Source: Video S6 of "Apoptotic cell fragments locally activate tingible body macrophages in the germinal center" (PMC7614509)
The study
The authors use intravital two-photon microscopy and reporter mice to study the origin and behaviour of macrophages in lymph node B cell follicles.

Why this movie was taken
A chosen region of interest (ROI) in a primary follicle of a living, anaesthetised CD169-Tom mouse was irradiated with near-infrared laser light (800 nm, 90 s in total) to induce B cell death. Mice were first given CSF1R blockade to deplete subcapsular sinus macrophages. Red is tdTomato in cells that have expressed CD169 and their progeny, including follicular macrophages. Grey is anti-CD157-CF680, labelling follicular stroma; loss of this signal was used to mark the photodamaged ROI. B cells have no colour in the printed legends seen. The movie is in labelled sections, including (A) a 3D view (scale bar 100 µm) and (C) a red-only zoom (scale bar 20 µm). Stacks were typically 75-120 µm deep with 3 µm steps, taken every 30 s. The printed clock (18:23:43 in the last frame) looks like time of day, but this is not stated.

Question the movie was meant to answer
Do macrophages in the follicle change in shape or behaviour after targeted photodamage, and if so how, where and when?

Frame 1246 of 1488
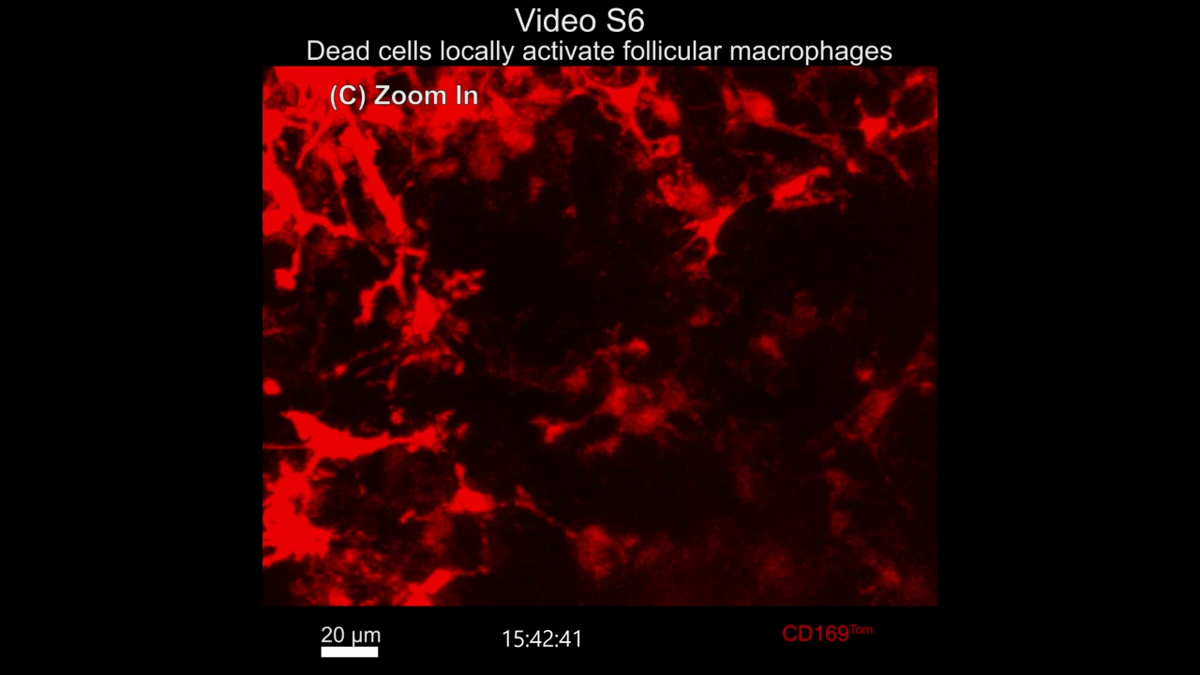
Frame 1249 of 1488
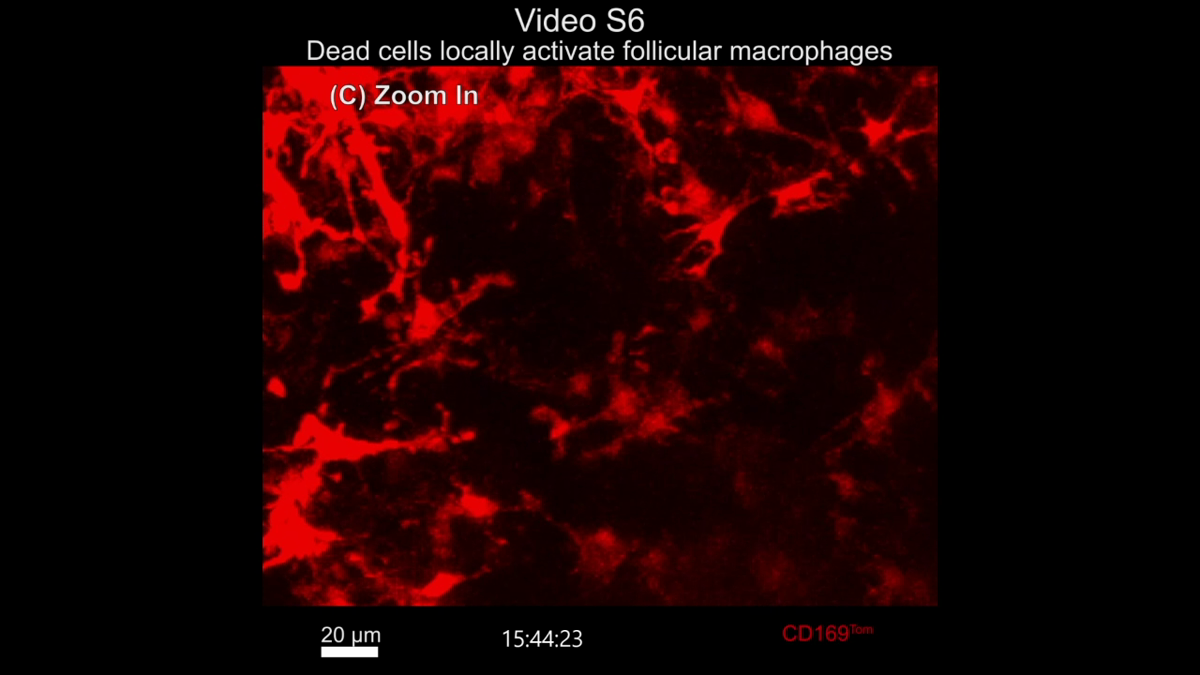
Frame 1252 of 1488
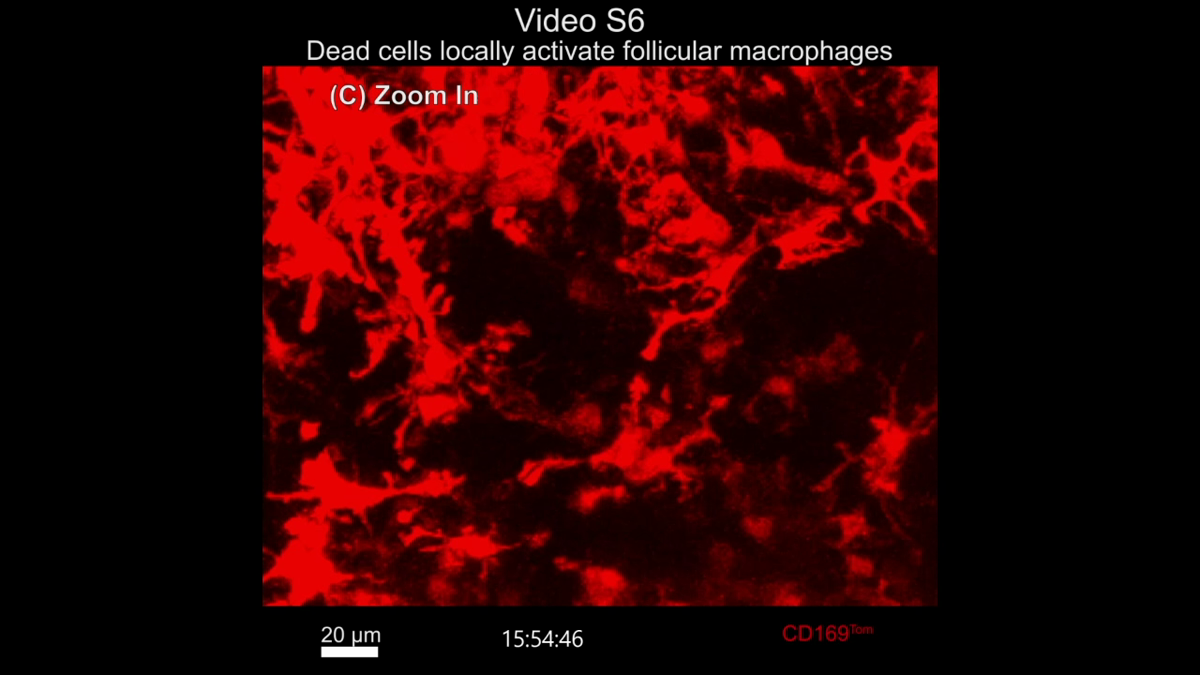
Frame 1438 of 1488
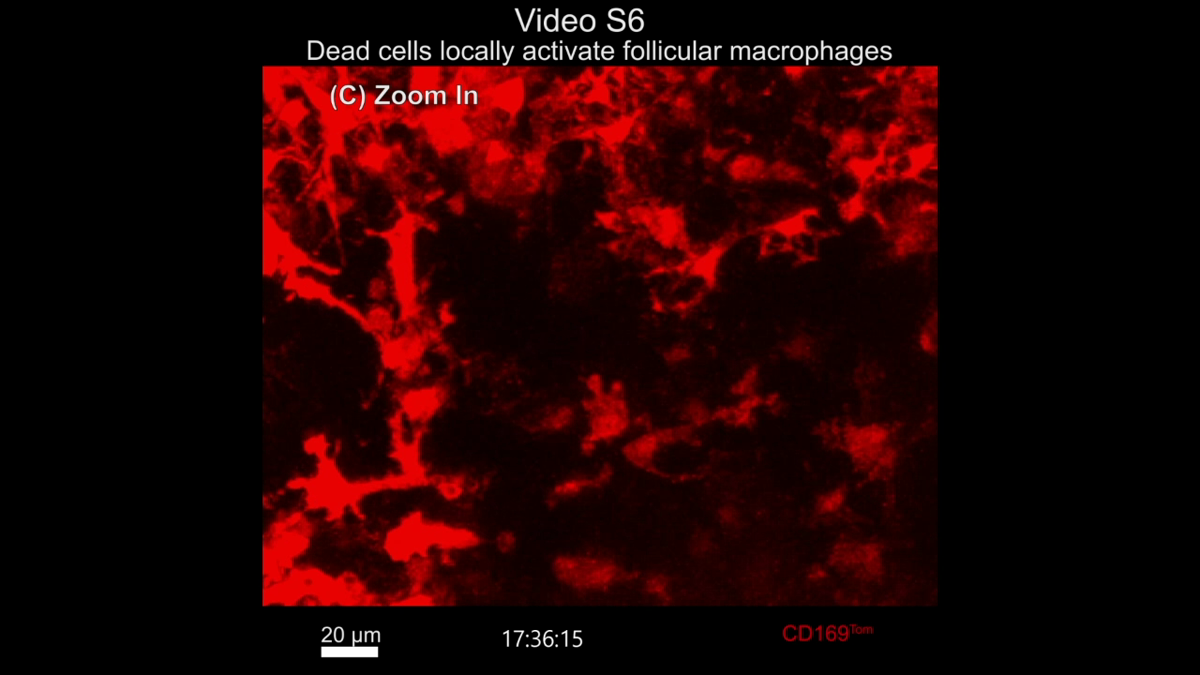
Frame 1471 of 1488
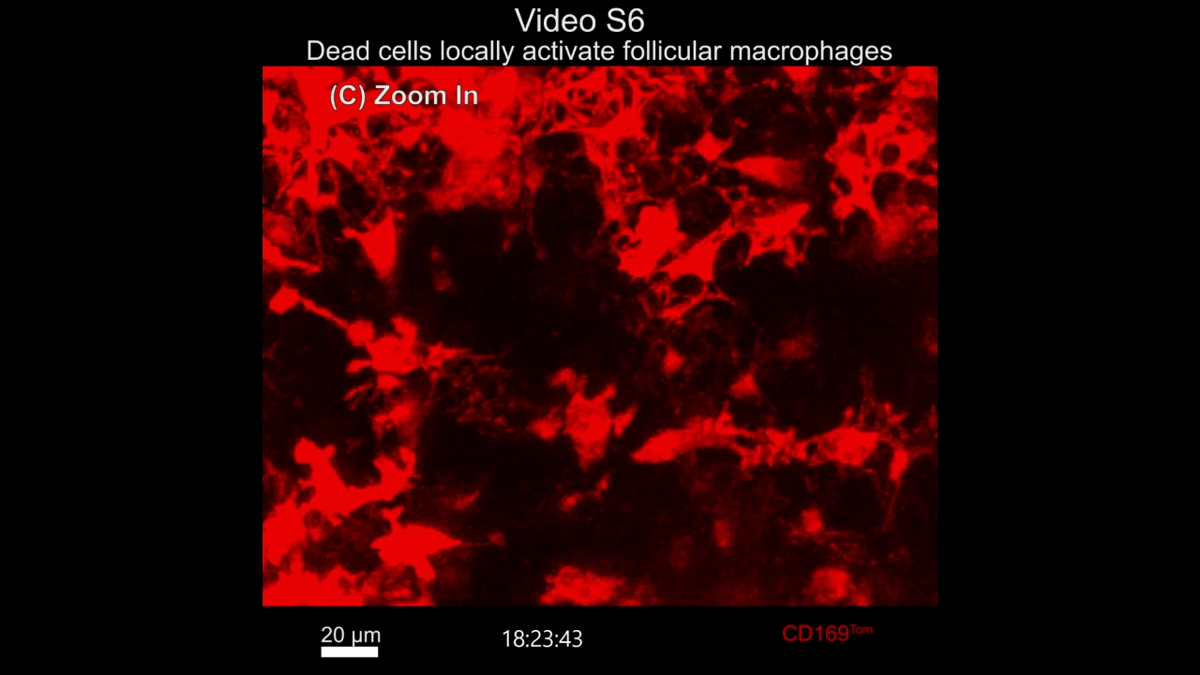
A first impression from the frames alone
A macrophage well away from the lesion loses its branches and becomes a smooth, compact body. Seen: this cell is spindly with several thin arms from 13:54 to about 16:23. By 17:04 it is a thick, smooth, dumbbell-like body, and it stays compact to 18:23 through several depth changes. The notes concentrate on border cells, but this change is at least as strong. Inference: rounding at this distance could mean that debris or soluble signals spread further than the ROI, that the cell took up cargo, or that long imaging, anaesthesia or the earlier CSF1R blockade stresses macrophages generally. Any of these affects how local the response is. A different cell moving into view is possible.

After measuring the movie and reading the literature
Distant macrophage shifts its bulk, keeps its branches
One macrophage about 80 micrometres from the laser-damaged spot looks thicker and two-lobed after a 19-minute break in recording, but its branches are not clearly lost, and nothing ties the change to the damage.

Not testable here: three-dimensional, depth-matched tracking and an unlesioned follicle imaged for hours. Everything below concerns one cell in one projected movie.

The first reader asked whether a macrophage well away from the laser lesion rounds up, which would make the response less local than the authors say. The cell lies about 82 um from the ROI edge. Until 16:21 it is a spindle with short, changing arms. It then looks thinner to 16:38, partly because the whole field dims. After a 19 min break, brightness is back and a mass sits at the tip of the left arm. It grows in continuous frames to give the dumbbell at 17:04, and the lobes merge from 17:26. Frames 1369-1420 are a single frozen picture.

So the outline changes, but branch loss does not hold up. At a fixed threshold, area doubles (141 to 286 um2) while skeleton length and ends rise slightly. At an adaptive threshold, length stays level and ends fall slightly, 8 to 6, within the scatter. The cell does become more solid late on, as the reader saw, but so do two of three reference boxes in the same field. The right reference box also gains area. Compaction is therefore not special to this cell.

What is distinctive is where the signal lies. Relative to a neighbour, the left part doubles and the right part falls to about a third, while the whole stays at 0.80-0.85. This favours one cell shifting its bulk along its arm. Against that, raw gain exceeds raw loss about 2.6-fold, a background-subtracted ratio rises from about 0.61 to 0.70 and then 0.91, much of the lobe is saturated, and a strand joins it to the cells below. A second macrophage moving into the line of sight remains possible. Brightness alone is less likely, because left and right change in opposite directions, and the stroma does not show a large shift at the break.

No evidence ties the change to the lesion: it comes more than two hours later, with no dead-cell label and no near-to-far wave shown. None of the five other movies can serve as a control.

Figure 7D-E shows no mean change in five distal macrophages, with individual lines going both ways. One changing distal cell does not contradict it, and the paper does not mention this cell. As written, the finding of a distant macrophage losing its branches is not upheld; a possible shift of one cell's bulk remains.

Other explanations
1) A second macrophage overlaps in projection (about 30%). FOR: raw gain exceeds loss; a strand links the new lobe to the bright cell mass below at 1333; background-subtracted total rises. AGAINST: whole-box total relative to the neighbour is nearly flat; no separate cell is seen arriving, although section B cannot resolve it.
2) Brightness or depth change alone (about 15%). FOR: the jump is at a break where brightness recovers; the right reference box also gains area, x1.56. AGAINST: left and right parts change in opposite directions; stroma correlation across the break (0.57-0.59) equals 19 min lags in the earlier segment (0.53-0.585), though a projection is insensitive to depth; growth continues after the break.
3) Debris or soluble signal from the lesion (about 5%). FOR: it follows the lesion, and hollow beads at process tips could be cups. AGAINST: onset after more than 2 h, one cell, no dead-cell label, no near-to-far wave shown, no clear branch shortening.
4) General imaging, anaesthesia or CSF1R-blockade stress (about 5%). FOR: solidity rises late in 2 of 3 reference boxes as well; anaesthetic and preparation affect microglial branching (PMC6513965). AGAINST: the upper-left cell keeps 7.5-12 ends and its skeleton length. No unlesioned control of this length.

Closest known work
PMC7614509 (source, opened) is nearest: same movie; near-ROI cells shorten processes, distal controls show no mean change, TBMs in germinal centres are called stationary. Left over here: one distal cell whose bulk appears to move, not established. PMC6513965 (opened by passages): brain microglia; anaesthetic and window preparation alter branch length and number, and processes move to a laser-ablated cell; different tissue, no distal body shift in the passages read. PMC13476746 (not opened, abstract opening only): microglia migrate to laser lesions over 72 h. PMC3365896 (not opened, abstract opening only): subcapsular sinus macrophage blebs in cell suspensions. PMC8648768 (not opened): only its reference to Uderhardt 2019 on cloaking of microlesions was seen.

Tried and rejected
Mask tracking from 13:54 at threshold 150 followed a neighbouring cell before 1264 and merged with others near 1447; those rows were discarded. Wide-field section B cannot separate the cell from the red mass below. Composite red minus green was confounded by display changes. The adjacent-frame stroma drop at the break suggested refocusing, but equal-lag comparison did not support that. My earlier label 'artefact' is withdrawn: the outline change is present; what fails is the claim that it is branch loss and rounding. Window medians with two thresholds and three reference boxes were added.

